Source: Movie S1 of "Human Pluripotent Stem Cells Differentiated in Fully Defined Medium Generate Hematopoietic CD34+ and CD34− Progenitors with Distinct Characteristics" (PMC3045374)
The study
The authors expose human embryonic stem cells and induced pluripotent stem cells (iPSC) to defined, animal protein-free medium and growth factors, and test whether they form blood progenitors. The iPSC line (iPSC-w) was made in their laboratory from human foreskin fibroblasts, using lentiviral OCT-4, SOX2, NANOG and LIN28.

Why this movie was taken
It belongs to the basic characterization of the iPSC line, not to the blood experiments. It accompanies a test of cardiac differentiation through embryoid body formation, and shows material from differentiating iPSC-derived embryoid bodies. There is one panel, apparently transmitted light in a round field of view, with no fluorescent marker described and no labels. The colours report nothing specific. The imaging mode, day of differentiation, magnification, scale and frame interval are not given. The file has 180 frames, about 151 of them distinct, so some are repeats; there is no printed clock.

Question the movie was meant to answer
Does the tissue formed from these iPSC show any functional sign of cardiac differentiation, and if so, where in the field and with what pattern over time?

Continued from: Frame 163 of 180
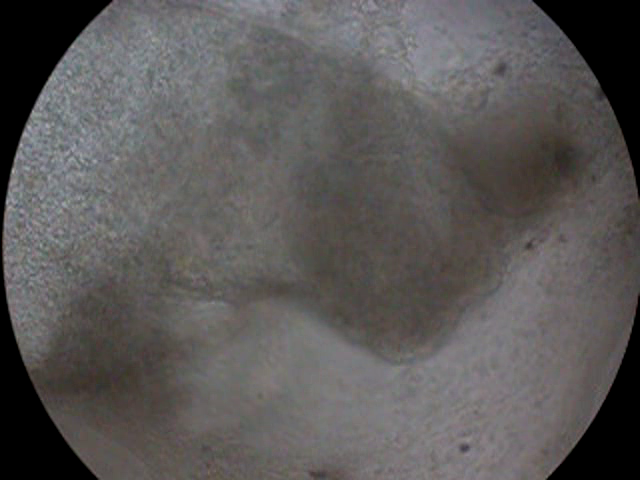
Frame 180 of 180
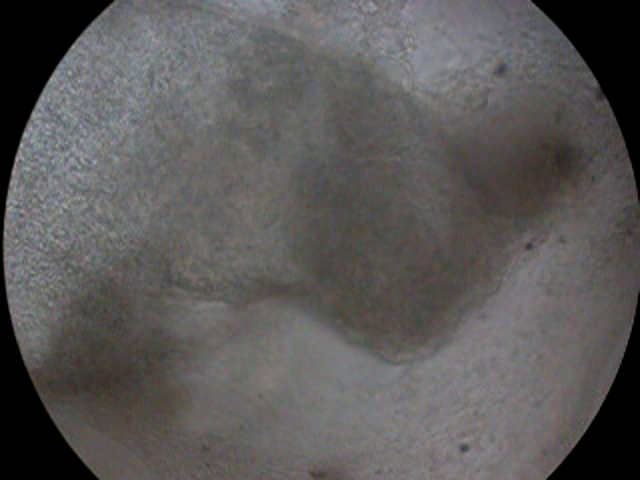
The tissue settles from its third contraction into rest, and no fourth begins before the movie ends. The tip of the mass stays extended and the margin on the open side stays filled out, while the specks on the thin layer hold still. The core keeps its resting brightness and the granular outgrowth shows no shared movement. The out-of-focus lobe's lower edge fades after about frame 169 although nothing retracts, so that faint edge alone is a weak sign of contraction state at rest.

This quiet fits the rhythm: an interval of 53 to 54 frames would put the next onset near frame 204. If these are cardiomyocytes, calcium is probably low and pacemaker-like cells are drifting toward threshold.

Overall, this iPSC-derived tissue shortens three times at nearly even intervals and with almost equal strength. Each time the core and the free end move most and the attached sheet is carried along or joins in, while the separate clump stays still. That is good functional evidence for cardiac differentiation, though two intervals are few, and proving the cell type would need sarcomere markers or electrical or calcium recordings.

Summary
This tissue, grown from iPSC-derived embryoid bodies, shortens spontaneously three times. Contractions become visible near frames 43, 95 and 151. The tip of the dense mass draws inward, the open-side margin tightens and a crease forms beside the out-of-focus lobe. The core darkens by about 8% and the tissue between it and the granular sheet by about 5 to 6%, which probably means thickening as the cells shorten. Full shortening takes three to five frames and is held only briefly. Recoil is clear near frames 49, 103 and 157, is mostly done about four frames later, and ends in a slow tail. The tip travels almost the same distance each time. The tissue then rests for most of each interval. The change at frame 5 is a drop in exposure, not a movement.

The likely mechanism is known from other cardiac cultures: pacemaker-like cells fire, gap junctions recruit neighbours, calcium drives actin-myosin shortening, and calcium removal allows recoil. The movie shows the deformation and its timing, but none of these molecular steps.

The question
The movie answers the functional part clearly and cell identity only partly. The tissue shows repeated spontaneous contraction, a sign of cardiac differentiation. Movement is largest at the tip and open-side margin, and darkening is strongest in the core. The granular sheet is not quiet: its grain rearranges in every beat, though it moves far less than the tip. The separate clump and the thin layer show no repeatable response, which excludes drift or a change of the whole image. Frame 47 shows the shortened state; frames 93 and 150 show rest just before contractions. The key transitions are 41–53, 93–109 and 150–163. Intervals are about 53 and 54 frames, uncertain by about two because most images are shown twice. Two intervals only suggest regularity, and the rate in seconds is unknown. Beating embryoid bodies from another human iPSC line contracted at about 0.24 Hz (PMC4710702), but the rate cannot be compared without a clock. Smooth muscle with its own pacemaker cells also contracts periodically (PMC12373395), so movement alone does not exclude it.

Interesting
1. The second beat shows itself in the core, on the side toward the crease, one image before the tip moves, and in all three onsets the core is slightly ahead of the tip. Excitation may start there, or the core may simply contract most strongly. The lead is clear in one beat and small in the others. Fast, timestamped imaging with voltage or calcium dyes would separate electrical spread from mechanical lag.

2. The sheet responds in every beat while the clump does not. The sheet could contain coupled muscle or be dragged passively. The response is certain; its cause is not. Optical mapping followed by troponin T, alpha-actinin, smooth muscle and connexin 43 staining of the same tissue would distinguish these.

3. Relaxation is not simultaneous: the strand is halfway back one to two frames before the tip in all three beats. In sheets of iPSC-derived cardiomyocytes, relaxation starts centrally and spreads (PMC7511828), but here unequal load could do the same. Confidence is moderate because the strand moves little. Local calcium imaging, and cutting the strand or the free edge, would test it.

